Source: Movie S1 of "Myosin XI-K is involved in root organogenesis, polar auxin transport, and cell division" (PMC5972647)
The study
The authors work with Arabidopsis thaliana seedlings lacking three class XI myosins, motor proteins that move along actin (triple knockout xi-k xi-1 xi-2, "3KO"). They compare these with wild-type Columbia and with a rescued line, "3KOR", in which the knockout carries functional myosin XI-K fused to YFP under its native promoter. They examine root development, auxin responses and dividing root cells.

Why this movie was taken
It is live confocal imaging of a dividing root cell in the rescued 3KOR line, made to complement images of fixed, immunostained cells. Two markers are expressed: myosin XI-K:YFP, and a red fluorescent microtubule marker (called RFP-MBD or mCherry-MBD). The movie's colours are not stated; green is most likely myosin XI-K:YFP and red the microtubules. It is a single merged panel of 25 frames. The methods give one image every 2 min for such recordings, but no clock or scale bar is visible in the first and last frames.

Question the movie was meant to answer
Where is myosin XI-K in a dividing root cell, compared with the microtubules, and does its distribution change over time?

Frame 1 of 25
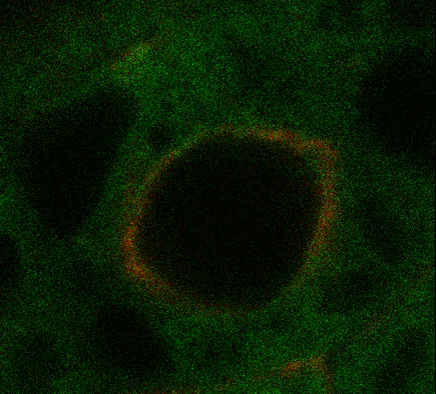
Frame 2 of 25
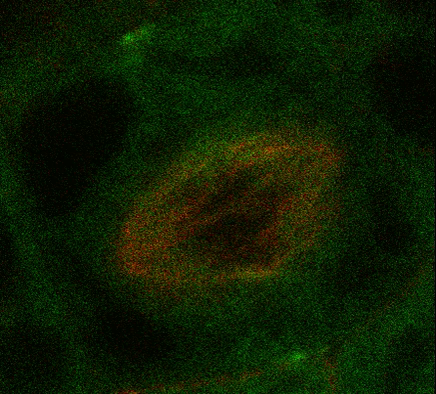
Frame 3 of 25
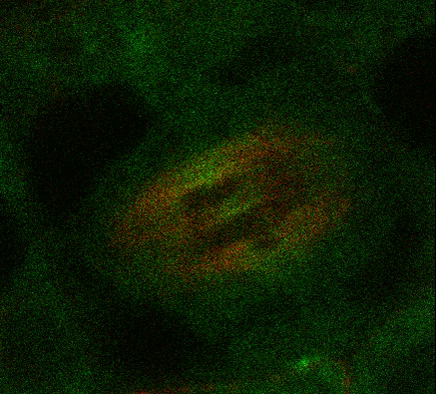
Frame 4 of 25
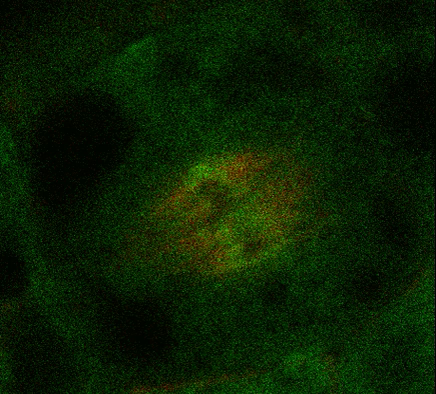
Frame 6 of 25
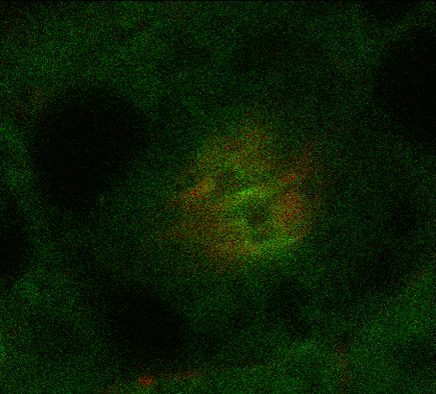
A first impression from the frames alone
XI-K sharpens into cortical spots just as preprophase-band microtubules fall and the nuclear envelope breaks down. Frames: in frame 1 both sites carry microtubule patches and at most slightly raised XI-K. In frame 2, when the nucleus has been lost, both have compact XI-K spots while microtubules are weaker; one spot persists in frame 3. Established: the band disassembles around envelope breakdown while some division-site proteins remain. Inference: XI-K may be recruited or compacted during the handover from microtubules to a microtubule-independent memory of the site. One optical section and a 2 min interval cannot exclude a focal change.

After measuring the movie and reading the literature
Myosin marks future division site early in mitosis
In one filmed plant root cell, as the nucleus breaks down, a motor protein appears as two bright spots at opposite cell edges close to where the new wall later attaches, which the source paper already shows with arrows on this same cell.

This concerns one cell in one movie, imaged in a single plane; the tests that would show recruitment (a z-stack, more cells, a free-YFP control, drug treatment) cannot be run here.

In frame 1 the microtubule band that predicts the division plane is visible around an intact nucleus. One frame later the nuclear outline has gone and a young spindle fills the space. Two compact patches of myosin XI-K now sit on opposite cortices. The first reader saw this correctly. In frame 2 both patches exceed all 1500 comparison windows searched the same way, and so does their rise from frame 1, about 1.6-fold and threefold. Microtubule contrast falls at both sites, although a neighbouring wall adds to the lower-right reading. In frame 3 only the lower-right patch is compact.

The places make biological sense. Late in division the plate end returns to within 10 pixels of the lower-right patch. At upper-left the match is looser, 11 to 24 pixels in frames 19 to 24 without drift correction, and the early plate axis misses that patch by 22 to 41 pixels.

The timing is weaker. The upper-left site already carries XI-K in frame 1, while lower-right does not exceed chance. So the motor may join the band at least in part before the nucleus breaks down. Between frames 1 and 2 the field moved by 5 to 12 pixels and a vacuole section grew by a third. From frame 3 the two sites behave differently. A ring passing in and out of a thin section would do this, so whether the amount of cortical XI-K truly rises is about even odds. That XI-K hands over from microtubules to a lasting memory of the site is untested.

The finding is published. Figure 7 shows this same cell at 0 and 2 minutes with arrows on these spots, and the text describes XI-K in the division zone once the spindle has formed. A commentary places myosin XI at the parental membrane in prometaphase, where the preprophase band had been. Figures 5, 6, 8 and supplementary Figures S6 to S8 add no early division-site data. A 2024 paper by Huang and colleagues, known here only by title and citation, says that the band recruits myosin XI. Myosin VIII tightens at this site in tobacco.

What remains is small: in this cell, XI-K was above background at one of two band sites in prophase, whereas the paper reports no detectable overlap with microtubules. The green and red peaks there are 15 pixels apart, so overlap itself is only partial. Volume imaging through envelope breakdown would settle it.

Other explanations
1) Focus or tilt brings a pre-existing ring into sharp section (about 0.45 for most of the rise). For: shift of 5-12 px, vacuole section +35%, upper-left blurred in frame 3 while lower-right stays, upper-left back as a streak in frame 4. Against: simultaneous rise at both sites, no comparable sharpening elsewhere. Needs a z-stack; cannot be run.
2) XI-K joins the preprophase band before frame 1 and outlasts it. For: upper-left is above all null windows in frame 1, and red and green overlap in its box (r = 0.55). Against: lower-right not above chance in frame 1; the upper-left green and red peaks are 15 px apart. It can be true together with 1.
3) Free YFP, thicker cytoplasm or a chance vesicle cluster (under 0.1). Against: two opposite sites near later plate ends. No free-YFP control.
4) Bleed-through of red into green (under 0.05). Against: red falls as green rises from frame 1 to 2, and the frame 2 peaks are 12-14 px apart. Note that the box correlation does not fall (upper-left 0.55 to 0.60, lower-right 0.17 to 0.32), so the two signals still overlap in part.

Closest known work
Nearest, opened: PMC5972647 (source), same cell and same two spots, arrowed. PMC5972558 (commentary, passages read): myosin XI at the parental membrane during prometaphase and again in cytokinesis, in the zone occupied by the preprophase band before envelope breakdown. Left as new beyond these: only per-site numbers, and XI-K above background at one of two sites in frame 1.
PMC4171706 (passages read): moss Myo8A-GFP in tobacco gathers at the preprophase-band position, tightens into a thin band as cells enter mitosis and stays. Same sequence, different myosin class.
PMC11234383 (passages read): cites the Huang preprint for TAN1, POK1 and myosin XI at the division site becoming diffuse when actin is disrupted.
PMC10291019 (passages read): maize myosin XI OPAQUE1 in phragmoplast guidance, a later step.
PMC13579333 (passages read): phragmoplast guidance in opaque1 alleles; lists Huang et al. 2024 Dev Cell, 'The microtubular preprophase band recruits Myosin XI to the cortical division site to guide phragmoplast expansion during plant cytokinesis'. That paper itself was not opened, since my searches found no PMC copy; by title it covers recruitment by the band.

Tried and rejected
Chance specks: rejected for frame 2 at both sites. My first integrated null used random points against a selected peak and was too lenient; it was replaced by peak-selected windows, which made lower-right in frame 1 indistinguishable from chance. Saturation and repeated frames: not found. Bleed-through: unlikely, though box correlations do not fall. Focus change: not rejected. Plate axis from frames 8-10 passes 4-13 px from the lower-right spot but 22-41 px from the upper-left one, which went against exact alignment; later plate ends match better but still 11-24 px off at upper-left. My earlier wording that both ends almost coincide was too strong. Spindle-axis fits were unstable and not used. No open copy of Huang et al. 2024 found.

